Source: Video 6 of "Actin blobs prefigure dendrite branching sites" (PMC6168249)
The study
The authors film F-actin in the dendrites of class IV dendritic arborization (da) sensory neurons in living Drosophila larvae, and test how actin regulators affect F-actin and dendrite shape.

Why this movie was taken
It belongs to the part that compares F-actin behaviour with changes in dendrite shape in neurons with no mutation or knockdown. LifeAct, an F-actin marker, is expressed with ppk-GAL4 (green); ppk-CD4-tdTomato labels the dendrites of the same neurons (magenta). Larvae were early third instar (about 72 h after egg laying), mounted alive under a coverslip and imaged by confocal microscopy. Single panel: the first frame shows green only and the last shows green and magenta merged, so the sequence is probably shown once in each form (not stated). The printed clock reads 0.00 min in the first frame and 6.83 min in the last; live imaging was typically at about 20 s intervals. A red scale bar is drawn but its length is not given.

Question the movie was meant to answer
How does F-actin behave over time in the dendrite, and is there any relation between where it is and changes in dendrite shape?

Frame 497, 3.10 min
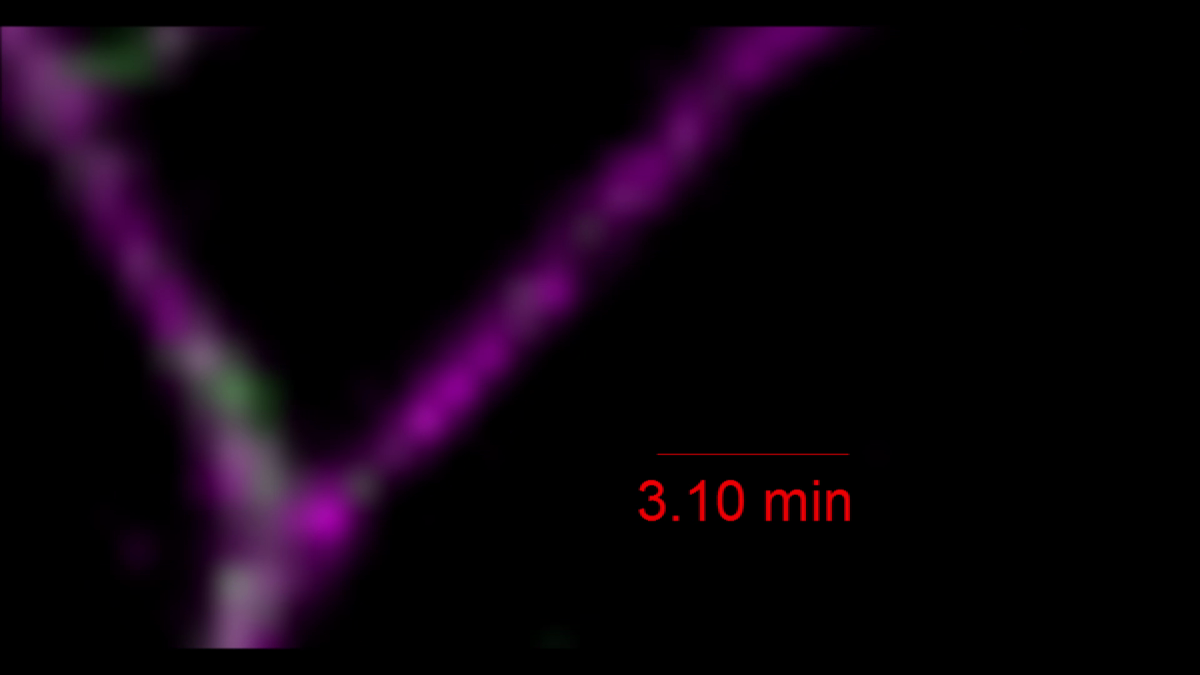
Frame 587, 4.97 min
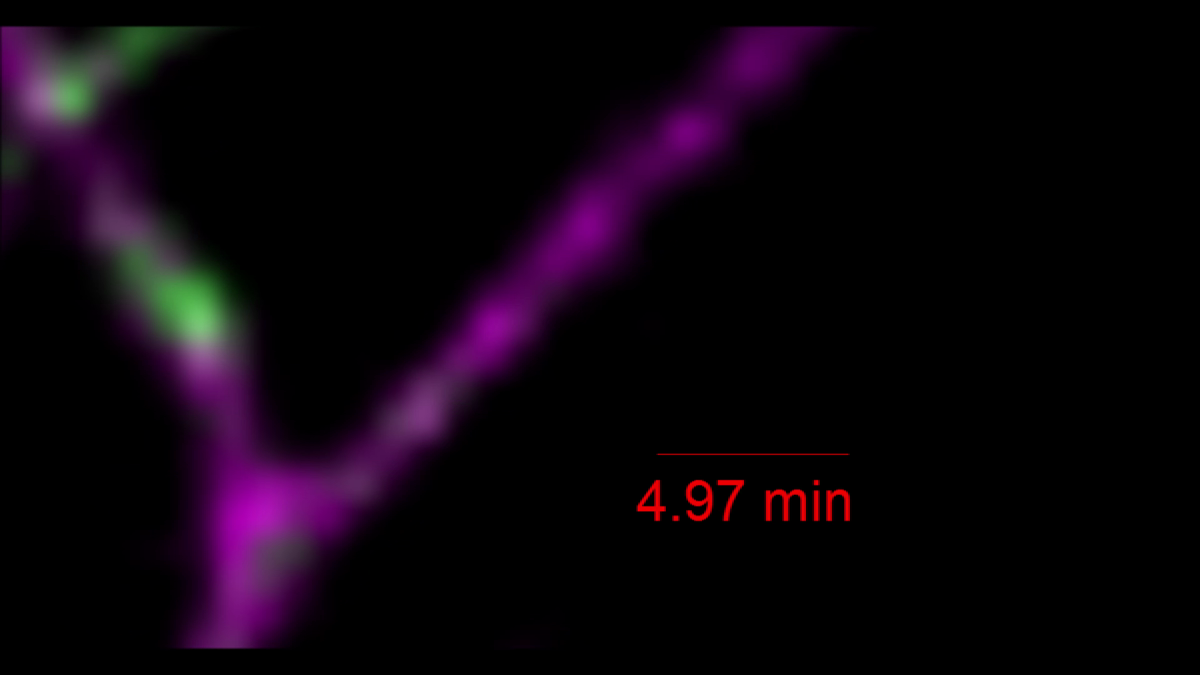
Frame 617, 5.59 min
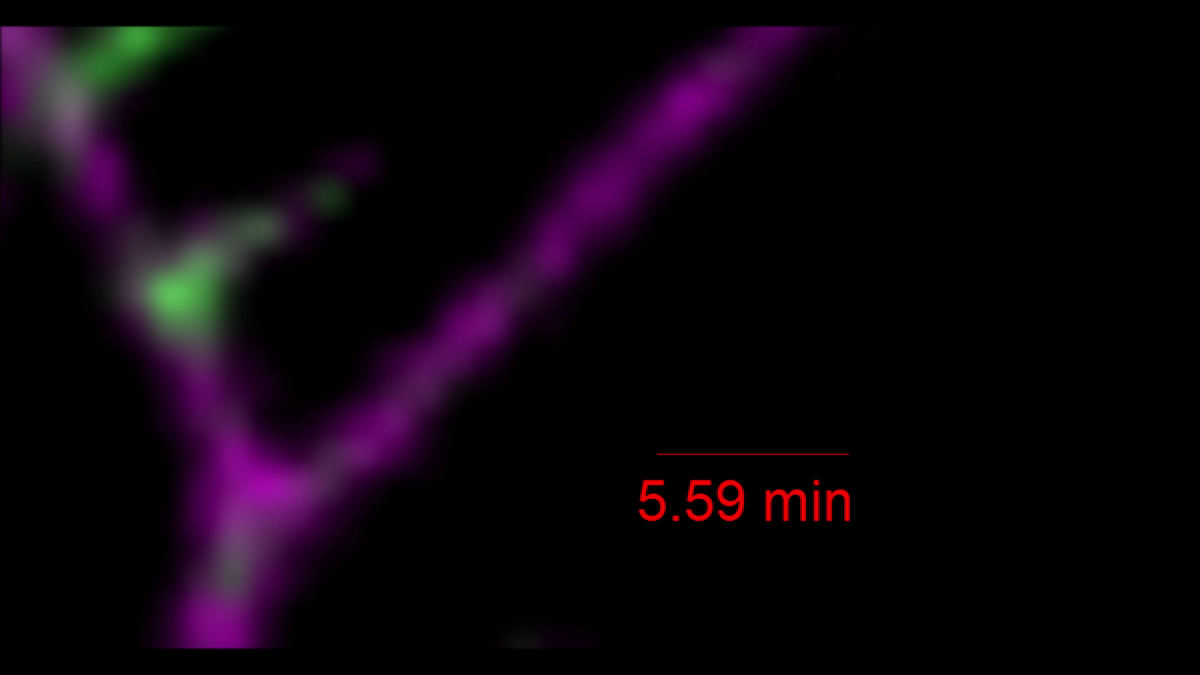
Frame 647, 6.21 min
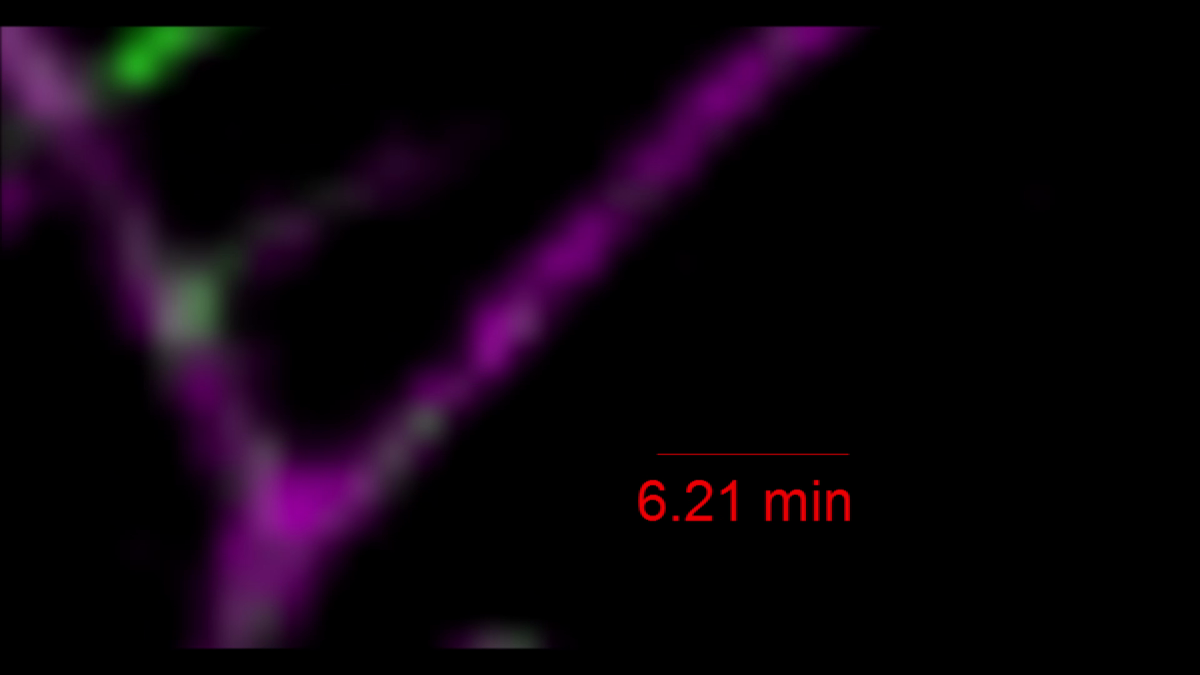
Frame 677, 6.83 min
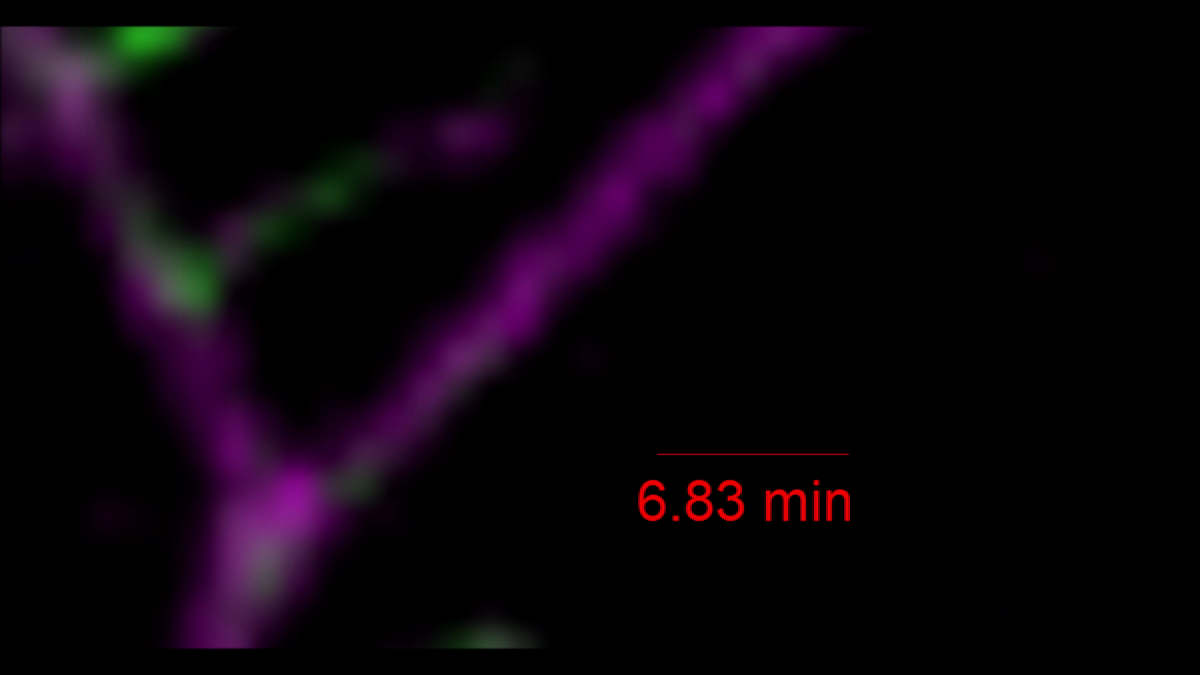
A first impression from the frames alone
Dense F-actin gathers on a twig-free stretch of shaft one sampling step before a branch emerges there. Seen: at 4.97 min LifeAct is dense on a shaft stretch with no CD4-tdTomato twig beside it. By 5.59 min a thin process carrying both markers leaves that patch, and it is still there at 6.83 min. Earlier notes record a first short, membrane-marked arm at 5.28 min. No membrane is visible beside this stretch at earlier time points, which favours new growth over filling of an existing twig. Established: branched or linear nucleators can push membrane outward. Inference: a local assembly burst prepares the site before outgrowth. This is one event and does not test cause.

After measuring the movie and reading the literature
Actin gathers where a dendrite branch soon sprouts
In a living fly larva, a bright patch of actin appeared on a smooth stretch of a sensory neuron's dendrite about 19 seconds before a new branch was first seen there, which is the event this movie was published to show.

The cause of branching was not tested, and the abrupt rise seen here did not repeat in the other movies. What is seen is one event: F-actin gathers on a smooth stretch of dendrite and a branch appears there one sampling step later.

In Video 6, LifeAct at the site is 10-18 display units from 3.42 to 4.66 min and 95 at 4.97 min, while the membrane marker on the same stretch stays level at 66 then 63. Membrane beside the shaft is 2.6 at 4.97 min and 26.2 at 5.28 min. The branch is thus first visible about 19 s after the patch; the listed 5.59 min frame shows it already longer. It remains to 6.83 min. One earlier time point, 2.17 min, also has high signal beside the shaft, but the shaft is broadened there and no twig is seen in the next step. A hidden or out-of-plane twig is not fully excluded.

The reader inferred a local assembly burst. The pixels partly support it: the site gains several-fold in display units while the rest of the field goes from 2714 to 2862 thousand units, so no donor is visible. Against it, the upper junction also brightens somewhat, the faint peak lay only a short way off one step before, and display values are smoothed and contrast-adjusted. Patches at the fork, and at the same site at 2.17 min, gave no prompt branch, so a patch is not sufficient.

In 3 of 3 other movies (7, 8, 9) a patch precedes the branch, but a several-fold last-step rise before membrane appears is seen in none. These movies were picked to illustrate the result and do not measure frequency.

The finding is the source paper's main result. Fig. 2A and the Video 6 legend mark this event at 298 s and 317 s, and Table 2 gives prelocalized blobs for 83% of 53 new branches. The burst is also published: Hatton et al. 2025 report a roughly twofold LifeAct rise in the minute before outgrowth in these neurons, dependent on Spire.

One small point is left. The authors label this an anterograde blob that stalled, but Fig. 2A skips 149-298 s, when the patch lies nearer the fork and fades and the site is dim. This example may be closer to local accumulation. That rests on one movie.

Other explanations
1. Anterograde blob that moved in and stalled (authors' reading), about 35%. For: a patch crosses the site at 2.17-2.48 min, and the weak peak moves y 360 to 310 between 4.66 and 4.97 min, roughly one step at the faster blob speeds in Fig. 1G (inference). Against: the site was dim from 3.10 to 4.66 min, the peak sat nearer the fork (y 360-415) and faded from 114 to 43, and the gain has no visible donor. 2. Focus or brightness change, about 5%. For: the upper junction brightens. Against: site CD4 is flat and right-arm LifeAct goes 21.4 to 19.4. 3. Actin filling an existing fine twig, about 3%. For: side-box membrane 28.3 at 2.17 min. Against: that time point is broadened along the shaft, and the box is at 2.6 at 4.97 min; an out-of-plane twig is not excluded. 4. Chance overlap of patch and branch, about 5% for this event. For: a fork patch (0.6-1.9 min) and the site patch at 2.17 min gave no prompt branch, so a patch is not sufficient.

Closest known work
PMC6168249 (opened; source): same movie, site and times; it calls the patch a stalled anterograde blob, whereas the full series shows the site go dark and then brighten abruptly. PMC12516318 (opened in passages; Hatton et al. 2025), the nearest independent paper: class IV da neurons, LifeAct::GFP and CD4-tdTom; about half of wild-type initiation puncta appear de novo and half are moving blobs; signal rises about twofold in the 60 s before outgrowth, and the rise needs Spire. Same cell type and same burst; differs in stage (L2) and has genetics. What is left as new is only a possible re-reading of one published example. PMC8290545 (opened in passages; Shi et al. 2021): C. elegans PVD dendrites swell 1-2 min before branching and the swellings are LifeAct-rich; different animal and neuron. Stürner 2019 was seen only as cited in PMC12516318. PMC6168268 (commentary) could not be opened.

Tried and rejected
Spliced or repeated frames (23 steps per pass, halves agree). Saturation (none). Focus as the cause of the 4.97 min rise (site CD4 and right arm do not rise). A pre-existing twig: the first corridor test was contaminated at 4.04 min, probably by the neighbouring arm (inference), and was replaced by the near-shaft box, then run on all 23 time points; 2.17 min is a positive reading put down to the broadened shaft. My first report covered only 3.73 min onward in that test; this is corrected. A general rule of a several-fold burst one step before branching came out against: 0 of 3 other movies. Fixed windows make the Video 7 values coarse.

